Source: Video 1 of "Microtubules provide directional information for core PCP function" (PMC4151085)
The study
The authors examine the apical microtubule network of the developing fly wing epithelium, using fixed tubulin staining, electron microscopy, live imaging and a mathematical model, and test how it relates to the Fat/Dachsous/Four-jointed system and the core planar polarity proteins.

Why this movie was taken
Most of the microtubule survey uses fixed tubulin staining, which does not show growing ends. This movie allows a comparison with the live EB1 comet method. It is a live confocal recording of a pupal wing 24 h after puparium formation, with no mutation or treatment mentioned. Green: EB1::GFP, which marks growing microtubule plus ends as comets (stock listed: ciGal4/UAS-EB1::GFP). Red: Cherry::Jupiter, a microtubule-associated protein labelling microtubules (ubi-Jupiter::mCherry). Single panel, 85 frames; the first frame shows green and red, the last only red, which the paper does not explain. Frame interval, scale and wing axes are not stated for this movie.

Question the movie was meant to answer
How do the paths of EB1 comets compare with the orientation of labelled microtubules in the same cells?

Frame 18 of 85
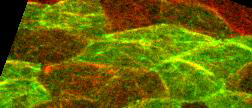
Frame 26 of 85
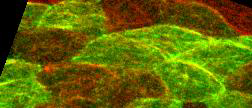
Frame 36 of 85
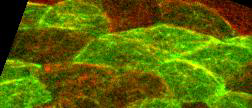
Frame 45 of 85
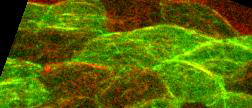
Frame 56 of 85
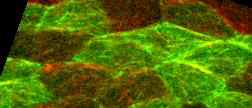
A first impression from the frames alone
Neighbouring cells share a microtubule axis but send growing plus ends in opposite net directions. The frames show EB1 tracks heading mainly toward the tapered end in the cell above the oblique border, and mainly away from the junction in the cell beyond it. In the central cell they diverge toward both ends. Established models of Fat/Dachsous bias predict a small shared excess in one direction across a region. If the difference between cells persists, the array axis and its polarity would be set separately, with polarity partly a property of each cell (inference). Few cells and short tracks make chance, or an unbiased wing region, a real alternative.

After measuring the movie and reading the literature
Neighbouring wing cells grow microtubules in opposite directions
In one recording of a fly wing, one of six readable cells grew its microtubules mostly toward the body and four mostly toward the wing tip, for what is probably a few minutes, but the spread between cells may be no larger than chance would give.

Microtubules under the surface of the fly wing run along the proximal-distal axis. In the distal wing pooled comets show no preferred direction. The first reader saw neighbouring cells whose comets headed in opposite net directions. The source figure places this field in the distal wing, distal to the right.

The key test is whether cells differ more than comet sampling predicts, and it came out mixed. Sets of six simulated unbiased cells match the observed spread in 4-39% of draws, depending on comet density and clustering. Steadiness in time is harder to imitate (P at most 0.0035), but the simulated cells fluctuate more than the real ones, so the match is imperfect.

The motion itself is there. With almost no drift, space-time correlation gives one net proximal cell, four net distal and one balanced among six EB1-bright cells. Motion energy agrees: -0.17 in the upper cell, +0.16 beyond the junction, zero in the central cell. Differences between cells exceed those between blocks (F=12.2), and halves agree (r=0.90). Support is strong in the upper, right and bottom-left cells, and weaker in top left (p=0.03, or 0.051 with a fuller outline) and lower right (0.08 or 0.03). Tracks agree in sign for the upper (3 right, 9 left) and right (11:3) cells, but neither is significant alone, some tracks are false, and the central cell's 3:10 contradicts its balance. Clusters of three comets remove significance.

Growth diverges in nine of nine cells, leftward more at the left and rightward more at the right. Unbiased nucleation spread through a cell predicts this with zero net, so the central cell is the ordinary case. Elsewhere the balance point is shifted: 84% along the upper cell, 23-33% in three others. Two rightward cells are cropped by the frame, which may create part of their bias. The axis is similar for comets in five of six cells, but looser for Jupiter.

The cause is untested. Anchoring material lies at both ends of wing cells, but nothing links it to these differences. The clip probably lasts a few minutes, so a few reused bundles could account for it. No other movie here shows EB1.

The source reports axis only and models distal cells as unbiased. In larval epidermis, individual cells were already found to 'differ wildly' in comet direction. What remains new is a small distal-wing example in adjacent cells. Whether polarity belongs to the cell cannot be told from one clip; long recordings of many whole cells would decide.

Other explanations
1. Sampling of few or correlated comets in an unbiased region (about 40%). For: spread reproduced in 4-39% of simulated sets; cluster-of-three p=0.19. Against: steadiness across blocks, halves r=0.90, simulated F rarely as large.
2. Long-lived bundles reused by successive comets, a fluctuation lasting minutes (about 45%, overlapping with 1). Would explain the steadiness. Only one clustered setting with longer delays was simulated (F reached in 0.35%); truly persistent bundles were not.
3. Stable polarity of each cell, from uneven nucleation or anchoring (about 15%). EM shows anchoring material at both P and D borders, nothing on a difference between cells.
4. Cropping or shape. BL is cut at its left and RIGHT at its right edge, so with divergence part or all of their rightward signal may be cropping. Straight unbiased growth in the drawn masks gives at most 0.02 net, so shape alone does not explain UP; curved growth along borders was not simulated. TL weakens from +0.18 to +0.135 with a fuller mask.
5. Different focal depth per cell: not testable in one plane.
6. Drift or flow: excluded (and opposite motion in adjacent cells).

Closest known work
PMC7776564 (opened), nearest: larval epidermis, 150-200 EB1 comets per cell, direction plotted per cell (Fig. 8e); 'individual cells differ wildly from each other', with no strong evidence for bias. Same: cell-to-cell variation of comet direction without pooled bias along the PCP axis. Left as new here: adjacent cells in the distal pupal wing, steadiness across one clip, and position of divergence within cells.
PMC4810745 (opened): same genotype, 24 h APF, distal wing; pooled comets unbiased (P=0.90); pooled per fly, cells not compared.
PMC5093320 (opened): cell shape sets microtubule alignment; passages read do not compare growth direction between cells.
PMC4151085 (source, opened): axis only.
PMC11014958 (opened): no passage matched.
Harumoto 2010 and Olofsson 2014 were not found in the search and are known only through the papers above.

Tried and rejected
Rejected: drift or flow, red-channel motion, time-shuffle null, mask-edge choice for the sign in five cells, straight unbiased growth in the mask as cause of net bias. Not rejected: unbiased sampling as the cause of the size of the spread. Kymographs show streaks of both slopes, so no cell is clearly one-way. Tracker counts are supporting only: false tracks, CEN disagreement, and the stricter setting crashed (RIGHT 9:1, TL 4:0, UP 2:5 before the crash). In dim cells no bias could be read.

